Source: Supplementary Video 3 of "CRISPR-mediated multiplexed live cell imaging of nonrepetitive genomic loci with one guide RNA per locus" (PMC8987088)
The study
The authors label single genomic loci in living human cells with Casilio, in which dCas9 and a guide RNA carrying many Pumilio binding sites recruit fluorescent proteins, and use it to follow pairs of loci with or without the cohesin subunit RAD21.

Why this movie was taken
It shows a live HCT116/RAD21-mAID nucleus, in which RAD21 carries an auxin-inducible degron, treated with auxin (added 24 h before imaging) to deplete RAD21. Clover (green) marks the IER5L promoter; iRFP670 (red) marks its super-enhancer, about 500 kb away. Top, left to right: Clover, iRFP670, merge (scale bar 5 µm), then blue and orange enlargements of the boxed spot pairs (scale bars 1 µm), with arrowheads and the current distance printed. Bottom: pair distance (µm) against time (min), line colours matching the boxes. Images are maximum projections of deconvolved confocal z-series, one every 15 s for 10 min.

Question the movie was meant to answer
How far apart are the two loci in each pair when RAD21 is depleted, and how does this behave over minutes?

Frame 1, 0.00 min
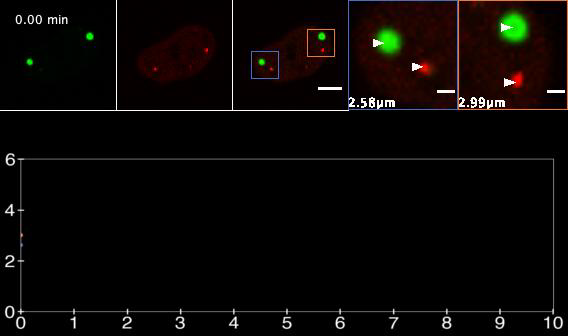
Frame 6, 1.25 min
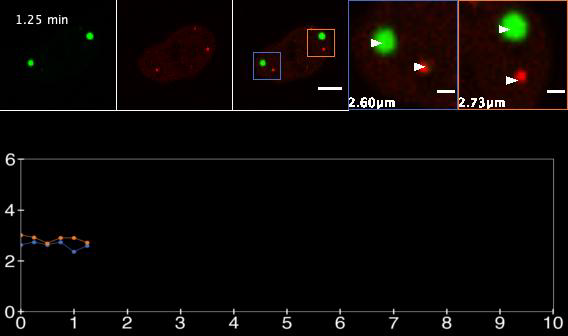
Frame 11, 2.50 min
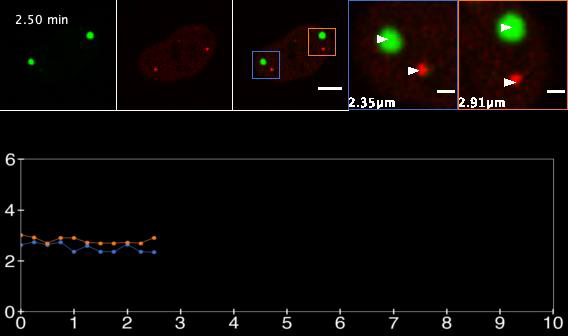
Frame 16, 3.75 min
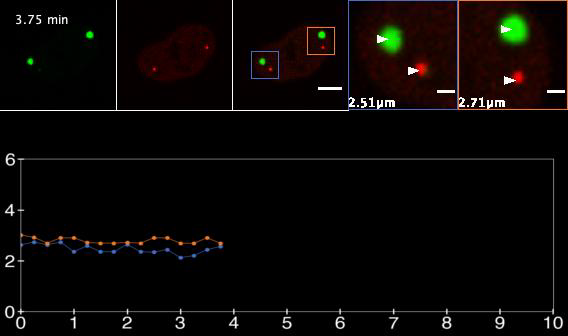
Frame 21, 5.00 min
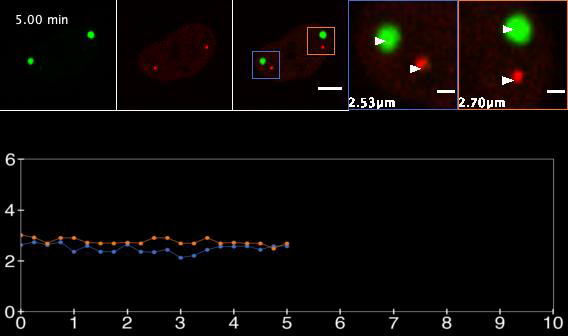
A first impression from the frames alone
A second, faint Clover focus stays with the first pair's super-enhancer throughout, and the other pair has none. Seen: a dim Clover signal sits within roughly 0.3 µm of the first super-enhancer in essentially every frame. Its side varies a little (right in frames 2, 10 and 38; lower right in frames 13, 30 and 39), but it follows the super-enhancer through all its displacements. The second super-enhancer, similarly bright in iRFP670, shows nothing comparable, so simple spectral bleed-through or Clover-PUF cross-binding to the super-enhancer guide is a poor explanation. Inference: co-movement for 10 min suggests physical linkage. One possibility is a weakly labelled second promoter copy (a sister chromatid) still next to the super-enhancer while the brightly labelled copy lies more than 2 µm away. The printed distance would then miss a close promoter–enhancer pair in a RAD21-depleted cell. The alternative is a nearby off-target site present or occupied on only one homolog.

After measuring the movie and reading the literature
Faint second green spot beside one red locus
In one cohesin-depleted nucleus, one of two red enhancer spots has a dim extra green spot about 0.3–0.5 µm away throughout a ten-minute movie; what the dim spot is remains untested, but the printed 2–2.7 µm distance uses only the bright green spot.

What cannot be decided comes first. No test that would identify the dim focus can be run on a compressed projection: there is no z, no second guide, no non-targeting guide and no cell-cycle stage. The finding rests on one of two pairs in one nucleus, with no clear repeat in five other movies. Three cleanly testable pairs there lack it, but at other loci; at this locus the other movies I opened are inconclusive or overlapped.

What is seen is solid. The first super-enhancer has a dim green companion in 41 of 41 enlargement frames and 40 of 41 frames of the Clover-only panel, where no red can leak. The other super-enhancer, as bright in iRFP670, has essentially none, and an injected spot about a third as strong was measurable there, though injection came after compression. The offset is roughly 0.3–0.5 µm, beyond the lateral chromatic shift.

Co-movement is weaker than the first reader thought. In arrow-free averaged panels the focus and the enhancer both shift about 0.22 µm in x while the bright promoter blob shifts slightly the other way. But high step correlations in the enlargement are inflated by shared crop jitter, y motion is common to all spots, frame-by-frame correlations in the Clover panel are low, and the focus–enhancer distance rises from 0.29 to 0.42 µm. The shift to different sides is within error.

The simplest inference, at about 35%, is a weakly loaded promoter copy on the same chromosome: a sister copy, or the true promoter with the 1.5 µm blob being non-specific. The sister version lacks a partner enhancer copy near the blob. The other conflicts with the competitor experiment, in which a cold promoter guide raised green-negative nuclei from 5 of 20 to 18 of 22. A non-specific or off-target dim focus is nearly as likely, at about 30%, because a close relative of this label makes foci around its own plasmids with or without dCas9. Capture of Clover at one enhancer, a satellite of the blob, or an optical artefact are less likely.

The paper does not mention the focus. Its tracking kept the two brightest spots per channel, and Fig. 4c and Supplementary Fig. 2c do not show it. A later study in HCT116 excluded replicated spots before measuring distances.

This does not bear on the population result. It is a reason to re-examine the deposited raw stacks at high gain and count dim promoter-colour foci beside the enhancer.

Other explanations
1. Non-specific or off-target Clover focus near SE1 by chance, about 30%. For: 20xPBSc foci form without dCas9 around gRNA plasmids; unpaired foci occur in this study, though in iRFP670 (three in Video 2); weak y co-movement and rising distance. Against: proximity, x drift; foci of separate plasmids were completely separated; guide chosen as unique.
2. Clover gRNA/PUF captured at one SE, about 15%. For: closeness. Against: absent at the equally bright SE2; offset exceeds the lateral chromatic shift (at most 0.035 µm).
3. Satellite of the bright blob or other nearby structure, about 10%. For: y motion shared with the blob. Against: x drift follows SE1 and opposes the blob.
4. Bleed-through, chroma leakage or deconvolution lobe, about 5%. Against: seen in the Clover-only panel, absent at SE2 and by the larger blob.
Remaining 5%: unlisted.

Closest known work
Nearest: PMC5863892 (opened). Same PUFc/PBSc labelling; extra foci with and without dCas9 from gRNA transcripts around plasmids. Differs: repeat targets, 20 sites, no partner locus. What is left as new is only this one case: a dim focus held beside one enhancer in a two-colour distance movie that counts the two brightest spots.
PMC12695666 (opened): HCT116, RAD21 degron, TAD anchors 345–918 kb; excluded replicated spots. Inserted arrays; mean distances not retrieved.
PMC12469696 (opened): CRISPR-Sirius in HCT116 RAD21-AID, replicated and unreplicated chromatin; single locus.
PMC10288748 (opened): review; cites the Casilio IER5L result, shows a replicated doublet.
PMC13127363 (opened): review; warns of single-guide off-target binding.

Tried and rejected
Bleed-through and chroma leakage: rejected (Clover-only panel, SE2). Insensitivity at SE2: rejected by injection, with the codec caveat. Fit bias: unguided search, 40/41. Lateral chromatic shift: too small. Enlargement step correlations: discounted, since crop jitter and the arrow mask are shared. Frame-by-frame Clover-panel co-movement: weak, against the claim. Counting faint foci across the nucleus, hence a chance-proximity test: not possible, codec flattens dim blocks. Video 2 as a repeat: not separable from glow. Orange-box green fits: unconstrained, unused.

